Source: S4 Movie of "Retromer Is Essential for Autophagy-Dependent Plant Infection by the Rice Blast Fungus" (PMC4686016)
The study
The authors study the retromer, a protein-sorting complex that recycles cargo from endosomes, in this fungus. They delete or GFP-tag its subunits and examine growth, spore formation, autophagy and development of the appressorium, the structure used to enter the plant.

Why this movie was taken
It is one of three matched drug-test movies (MBC, latrunculin A, DMSO solvent control). The strain carries MoVps35, the core retromer subunit, fused to GFP (green) under its own promoter in a MoVPS35-deletion background. Conidia (spores) were placed on hydrophobic plastic coverslips and, at the hooking stage of early appressorium development, treated for 30 min with 10 µM MBC, a microtubule-destabilising drug. Single green panel, spinning-disk confocal, 100x objective. Printed clock 0.00 to 7.35 s, with about 50 distinct frames (roughly 0.15 s apart, estimated). Scale bar 10 µm. The drug and the cell parts are not labelled in the frames; the treatment is taken from the caption and file order.

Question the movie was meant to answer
How does the MoVps35-GFP signal behave over time in cells treated with a microtubule-destabilising drug?

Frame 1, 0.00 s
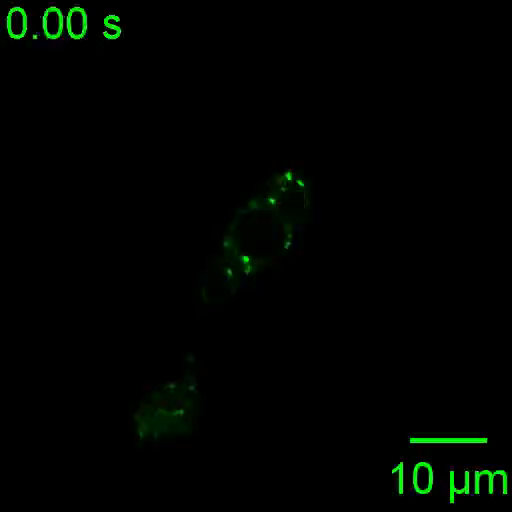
A rice blast conidium has germinated, and the swelling at the far end of its germ tube is probably the hooked tip starting to become an appressorium. The parts are unlabelled, so I infer them from layout. MoVps35 is the core of the retromer's cargo-recognition subcomplex. In yeast and animal cells, retromer coats endosomes and gathers receptors into tubules that return to the Golgi or plasma membrane, sparing them from vacuolar degradation. A developing appressorium must remodel membrane and recycle conidial contents, so this sorting probably matters here.

MoVps35-GFP sits mostly in bright puncta, probably endosomes; in this fungus the Rab7 homologue MoYpt7 recruits MoVps35 to late endosomes and the vacuolar membrane (PMC7814966). In the conidium they line the margins of large dark compartments, the widest about 7 µm across, too big for a nucleus and most likely a vacuole that squeezes cytoplasm and endosomes into a thin rim. The swelling looks more diffuse, with small puncta and a short elongated element that could be a tubule or merged spots, but video compression smooths this opening frame. The germ tube between is almost dark, perhaps because it lies out of the focal plane.

In rice blast, late endosomes carrying a G-protein regulator travel on microtubules, and MBC stops them (PMC3731250). After 30 min in MBC, retromer membranes have kept their punctate form; whether they still move, one frame cannot say.

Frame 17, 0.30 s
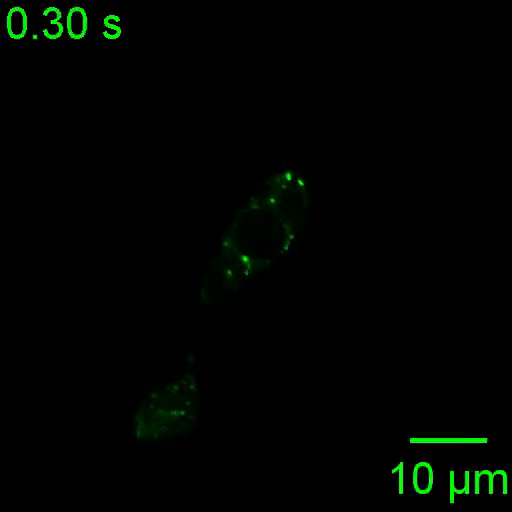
The brightest MoVps35 membranes in the conidium hold their places over this first 0.3 s. The pair at the far end, the spot between the two dark compartments and the spots at the base of the large one each stay within about 0.3 µm. In *Ustilago*, early endosomes run along microtubules at roughly 2 µm/s, which would carry them about 0.6 µm in this time. The stillness fits lost microtubule tracks, but such endosomes also pause often, and organelles wedged against a vacuole may be confined anyway, so it is weak evidence so far.

Along one flank of the large compartment, the puncta now form a short chain following its edge, perhaps by local jostling. In the swelling, many more small puncta stand out; because detail sharpens across both cells at once, this is probably video compression clearing rather than new retromer recruitment. The elongated element noted earlier now looks more like a row of separate spots than a tubule.

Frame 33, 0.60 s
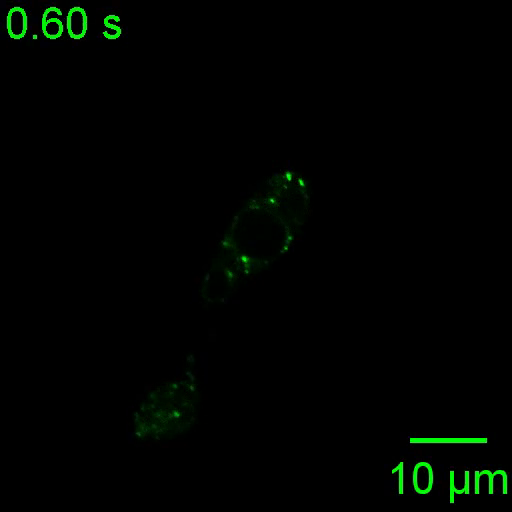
In the conidium, the brightest retromer membranes stay where they were, within about 0.3 µm over a second 0.3 s interval, so pausing alone becomes a slightly less comfortable explanation, though anchoring to or wedging against the vacuole still fits. The flank spots shift a few tenths of a micrometre along the large compartment's edge, with no sustained run.

The developing appressorium is less static. Its row of MoVps35 spots, about 1.5 µm long, gives way to one brighter punctum. Small endosomes may have gathered or fused, or one may have come into focus as its neighbours left. The shift is well under 1 µm, within reach of diffusion or actin-driven jostling without microtubules.

A third dark compartment, about 3 µm wide, now shows a faint MoVps35 rim near the germ tube. Rice blast conidia have three cells, so the three compartments may be one vacuole per cell, but no septa are visible. The rim probably just became clearer, without new recruitment.

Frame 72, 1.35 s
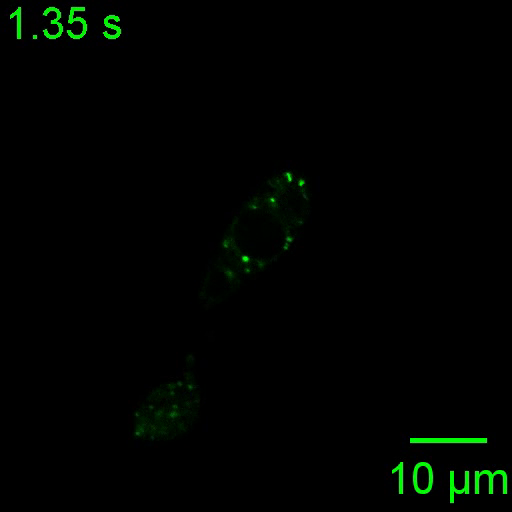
The conidium's large retromer membranes remain parked. Over this 0.75 s the far-end pair, the spot between the vacuole-like compartments and the brightest spot at the base of the large one each stay within roughly 0.2 µm, whereas a run at the *Ustilago* speed would cover about 1.5 µm. This adds to the case for lost long-range transport, though tethering to the vacuole could hold them just as well. One far-end body looks more drawn out, about 1 µm long, perhaps a tubule or two touching endosomes. A weak punctum at the base of the large compartment sharpens early and persists, probably a small endosome settling into the focal plane.

In the appressorium, the bright punctum loses about half its brightness over 0.45 s and often looks two-lobed, but a spot remains within roughly 0.8 µm of the same place to 1.35 s. A small cluster that overlapped briefly, or moved slightly in focus, explains this better than fusion into one lasting endosome. Dimmer neighbours keep rearranging around it. Endosomes at the neck stay put, with no visible traffic along the germ tube, so this motion looks like undirected jostling, which needs no microtubules.

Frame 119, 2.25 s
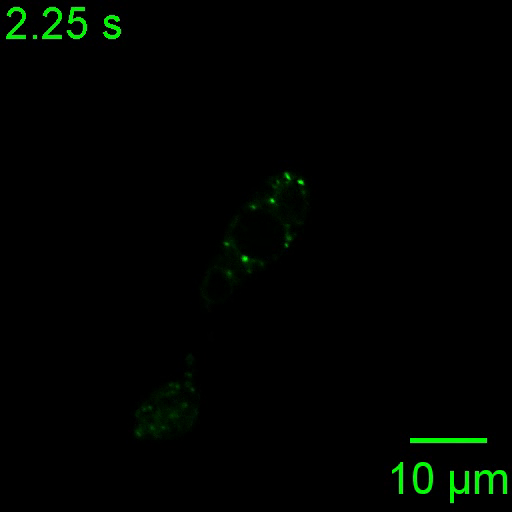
The conidium's large retromer membranes stay anchored: the far-end pair, the spot between the vacuole-like compartments and the brightest basal spot each end within about 0.2 µm of where they were 0.9 s earlier. Pausing of the same few bodies for the whole 2.25 s is becoming unlikely, but stable tethering would look the same, and only the solvent control can show what MBC changed. The drawn-out far-end body resolves into two touching lobes at 1.65 to 1.80 s before becoming more compact by 2.25 s. Two neighbouring endosomes shifting against each other therefore fit better than one tubule.

A MoVps35 punctum sharpens in the neck of the developing appressorium by 1.65 s and then stays nearly in place. It emerges from faint local signal, so it probably entered focus rather than travelling in. Inside the appressorium, small endosomes still change brightness and spacing, while one at its outer edge and one near its centre hold their positions, so mobility differs between membranes.

The third compartment's rim is now nearly complete, probably thin cytoplasm around a vacuole, although MoVps35 on the vacuolar membrane is possible.

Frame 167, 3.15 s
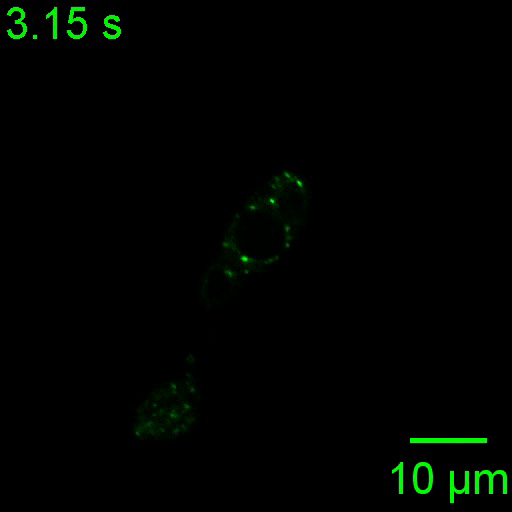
A pair of small retromer membranes appears beside the large compartment and begins to separate, while the brightest bodies stay anchored: the basal spot, the one between the compartments and the far-end pair each remain within about 0.3 µm over 0.9 s. A faint spot has lain on the rim between the flank chain and the basal body since 2.25 s. At 2.85 s a close, much brighter MoVps35 doublet stands there, and by 3.15 s it has opened into a broken arc about 1.5 µm long, its leading part shifted about 0.4 µm toward the basal body and its other part still in place. The arc is probably two endosomes moving apart, though a short tubule being stretched would look alike.

Because faint signal was already there and no spot crosses from the flank chain, the doublet probably came into focus rather than sliding in along the rim.

One far-end body loses almost half its peak brightness while staying in place. Its neighbour stays bright, so a local tilt or focus change is likelier than bleaching; loss of retromer from that membrane is also possible.

In the appressorium, small puncta keep reshuffling while the outer-edge endosome stays put, and no traffic is visible along the germ tube.

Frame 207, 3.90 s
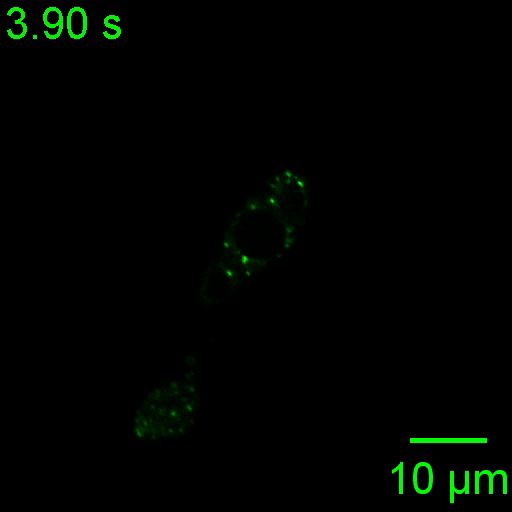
A small retromer membrane makes a short, fast slide along the rim of the large vacuole-like compartment. The leading spot of the arc moves steadily toward the basal body, covering about 1.2 µm from 3.15 to 3.75 s. From its doublet at 2.85 s it has gone about 1.6 µm in 0.9 s, close to 2 µm/s, and it dims as it reaches the hazy signal beside the basal body. Its former partner shifts about 0.4 µm the other way and lingers faintly. So the arc was separating endosomes, not a lasting tubule.

The speed matches motor transport, so some movement probably survives MBC, perhaps on residual microtubules or by actin. However, the run is short, its steps are uneven, and successive endosomes passing through focus could imitate it.

The conidium's large retromer bodies again stay within about 0.2 µm over 0.75 s. Two smaller ones near the third compartment sharpen in place, one more than doubling in peak brightness, probably through small focal shifts.

In the appressorium, a central punctum stays within about 0.3 µm and brightens from 3.60 s while dimmer neighbours flicker, close to where a central spot has sat for most of the movie. Some interior endosomes are therefore held, not only the outer-edge one. Local tethering or crowding would fit.

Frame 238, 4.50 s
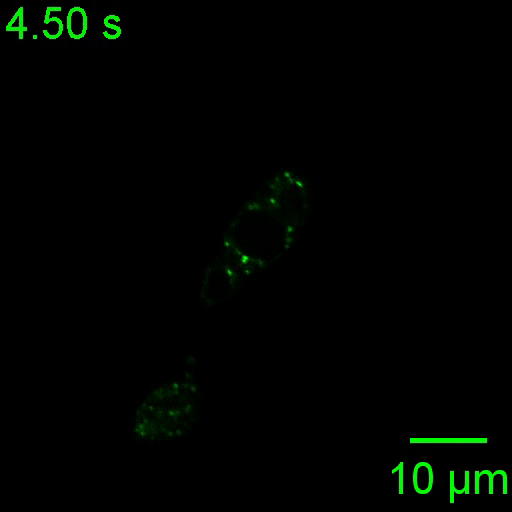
The conidium's retromer bodies stay anchored while the membrane around them changes shape: over 0.6 s the far-end pair, the spot between compartments and the brightest basal body each shift by about 0.2 µm or less. From 4.05 s a thin strand of MoVps35 signal runs from the basal body about 2 µm along the large compartment's rim, reaching the weak punctum that has long sat there, and a fainter line joins its other side to the flank. These could be retromer tubules, but rows of small endosomes or signal in the thin rim cytoplasm would look similar. No punctum visibly travels along them.

In the germ tube, a faint round body about 1.2 µm wide keeps the place it has held since the first frame. It is evenly filled in most frames and only occasionally has a dimmer centre, so it may be an enlarged endosome or small vacuole, or simply a blurred cluster; retromer at its edge alone is not clear.

In the appressorium, the central punctum stretches into a close pair and the outer-edge body dims into separate spots, so the membranes I called held may be small clusters that loosen locally.

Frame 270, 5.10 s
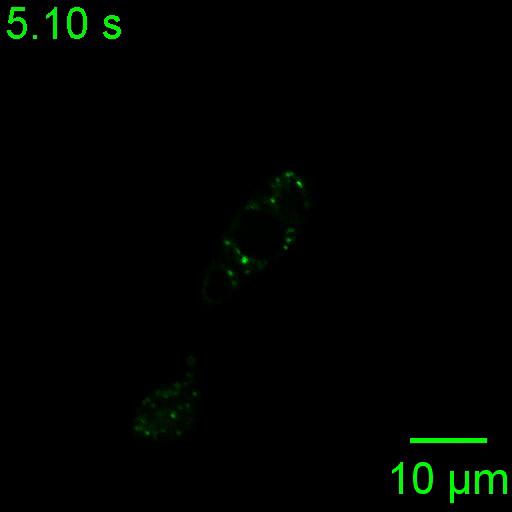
The retromer membranes keep rearranging around fixed anchor points. Over 0.6 s the basal body, the spot between compartments and the brighter far-end body barely move, while the other far-end body broadens in place. The strand on the basal body's outer side breaks into separate spots by 4.80 s and fades to haze by 5.10 s, so a row of small endosomes now fits better than a tubule. The line toward the flank persists, with a brighter, elongated stretch midway, so a tubule remains possible there.

Beside the third compartment, a second MoVps35 punctum sharpens between 4.95 and 5.10 s, about 1.4 µm from its dimming neighbour. Faint signal was already there and no spot crosses the gap, so a change of focus is likelier than fission or a run.

In the appressorium, the central pair becomes one compact punctum by 4.80 s and stays so, through overlap or possibly fusion. The round germ-tube body and the neck punctum hold position, and no long-range traffic is visible.

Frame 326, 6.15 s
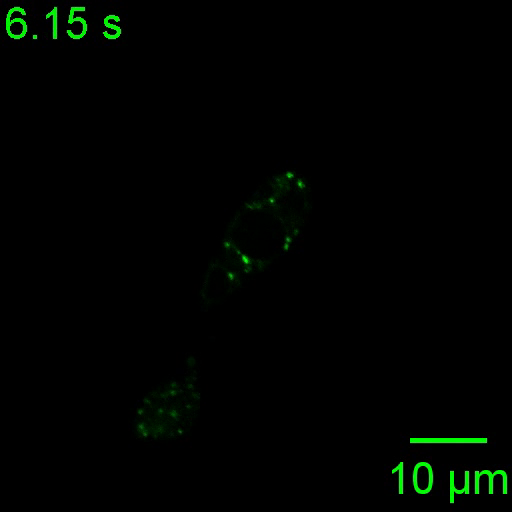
The conidium's retromer membranes still loosen and regroup locally while their main anchor points hold. Over 1.05 s, the basal body, the spot between compartments and the far-end pair each shift by roughly 0.2 µm or less. The line from the basal body toward the flank joins it by 5.40 s, then looks beaded, and the basal body is drawn out by 6.15 s. A touching row of small endosomes now seems likelier than a lasting tubule, though a short tubule could still form there.

Across the large compartment, the end punctum of a short chain drifts about 0.7 µm outward, too slow for motor transport at the *Ustilago* speed. The body beside the third compartment also creeps about 0.4 µm along the rim, away from the basal body, so not every conidial membrane is fixed. Its second punctum is nearly gone by 5.25 s, supporting a passing change of focus.

In the appressorium, crowded puncta give way to fewer, better separated ones around the persistent central punctum. The round germ-tube body stays in place. No spot visibly travels between the cells.

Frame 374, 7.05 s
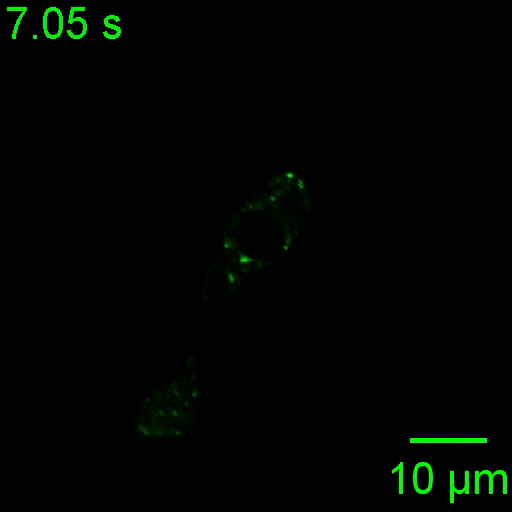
The retromer membranes end this stretch largely anchored, but their shapes and brightness change. Over 0.9 s the conidium's basal body and far-end pair shift by about 0.2 µm or less, and the spot between compartments by roughly 0.3 µm. One far-end body brightens while the other splits into two dimmer lobes, and the spot between compartments dims. These opposite changes cannot be bleaching alone; small focal shifts or local changes in retromer would explain them.

The basal body rounds up by 6.30 s, so its earlier stretch was brief, then extends toward its outer side by 7.05 s as the line to the flank fades. The body beside the third compartment creeps another 0.3 µm and lengthens to about 1 µm along the rim from 6.90 s. Either could be a short retromer tubule, but adjoining endosomes would look alike. Across the large compartment, the chain blurs into a streak with one distinct spot, probably through small focal shifts.

In the appressorium, the central punctum and a neighbour persist while an outer-edge spot fades and another sharpens near the neck, with no visible path between them. Over 7 s the only fast movement I can follow is the 1.6 µm slide along the large compartment, which fits reduced transport, but the solvent control must show how common such runs normally are.

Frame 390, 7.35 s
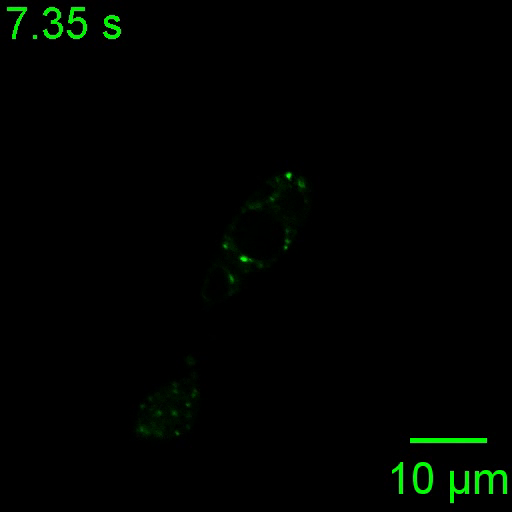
The conidium's brightest retromer membranes finish the movie still anchored, with the basal body, the far-end pair and the spot between compartments each within about 0.2 µm over this last 0.3 s. One far-end body, dimming for a second or more, is now a faint patch, while its neighbour is bright again. The streak across the large compartment resolves into a row of three MoVps35 spots, as expected of neighbouring endosomes rather than one tubule. The body beside the third compartment shortens by 7.20 s and is drawn out again by 7.35 s, so the lengthening I noted was probably a tilt or focus change. The basal body becomes compact but keeps a short outward tail, where a brief tubule remains possible.

In the appressorium, the central punctum and its neighbour hold about 2 µm apart while weak peripheral puncta sharpen in place.

Retromer evidently stays on punctate membranes in MBC, so its attachment probably does not depend on intact microtubules. Mostly local jostling fits lost tracks, but one fast slide occurred along the vacuole-like rim. A single plane and 7 s cannot attribute the stillness to the drug, and nothing here shows that the microtubules are gone.

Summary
Retromer, by analogy with yeast and animal cells, gathers cargo on endosomes and returns it to the Golgi or plasma membrane; in rice blast MoYpt7 recruits MoVps35 to late endosomes and the vacuolar membrane (PMC7814966). Here MoVps35 marks puncta, probably endosomes, in a germinated conidium and its developing appressorium. In the conidium, most puncta lie in thin cytoplasm around dark compartments that are probably vacuoles. The study's untreated MoVps35 movie, with membranes and cross-walls also visible, shows one such compartment in each of three conidial cells.

From 0.00 to 7.35 s the brightest conidial bodies stay within about half a micrometre of their starting places, while their shapes and brightness change. A doublet at 2.85 s beside the large compartment opens into an arc by 3.15 s; one spot then slides about 1.6 µm toward the basal body by 3.75 s, close to 2 µm/s. A strand from the basal body forms from 4.05 s and separates into spots by 4.80 s, as neighbouring endosomes would. The body beside the third compartment creeps about 0.7 µm after 5.10 s. One far-end body dims by half and recovers while the other fades near the end.

In the appressorium, smaller puncta reshuffle around a central one that recurs at nearly the same place through most of the movie. No punctum visibly travels between conidium and appressorium.

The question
After MBC, MoVps35 stays on discrete membranes that mostly jostle and change shape locally, with one short, fast slide. The frames at 0.00, 1.35, 3.90, 5.10 and 7.35 s show the conidial anchor points holding, while appressorial puncta rearrange over short distances.

The movie answers the descriptive question partly; small appressorial puncta cannot be tracked reliably in one plane. In the matched DMSO cell many conidial bodies also stay parked, and typical steps are alike (about 0.13 µm per 0.15 s in both). Two of its six brightest conidial bodies end more than 1 µm away after about 6.6 s, against none of six here. The conidial pattern also changes more in DMSO over 6 s (correlation about 0.5, against 0.7 to 0.8 here), but the appressorium shows the reverse (0.44 against 0.26). With one cell each, this does not establish a drug effect. In rice blast, MBC does stop late endosomes carrying another cargo (PMC3731250). More cells, longer recordings and evidence that MBC removed the microtubules are needed.

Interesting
1. A weak MoVps35 rim surrounds the third compartment, clearest at 5.10 and 7.35 s. Retromer might lie on the vacuolar membrane as well as on endosomes, or the rim may be thin cytoplasm. I am unsure; a vacuolar membrane marker, a lumen dye and free cytosolic GFP would separate these.

2. A spot slides about 1.6 µm along the large compartment between 2.85 and 3.75 s despite MBC, while bright bodies beside it stay parked. Residual microtubules, actin or successive spots entering focus could explain it. I am fairly sure of the moving signal, less sure it is one endosome. Faster three-dimensional tracking with a microtubule marker, and MBC with latrunculin A, would test it.

3. A round body about 1.2 µm wide persists in the germ tube near the appressorium from 0.00 to 7.35 s, with a dimmer centre in only a few frames, such as 4.80 s. It could be an enlarged endosome, a small vacuole or an unresolved cluster. I am sure of the body and unsure of its identity; FM4-64 uptake, Rab7 or Atg8 labelling, and electron microscopy of the same cell could identify it.

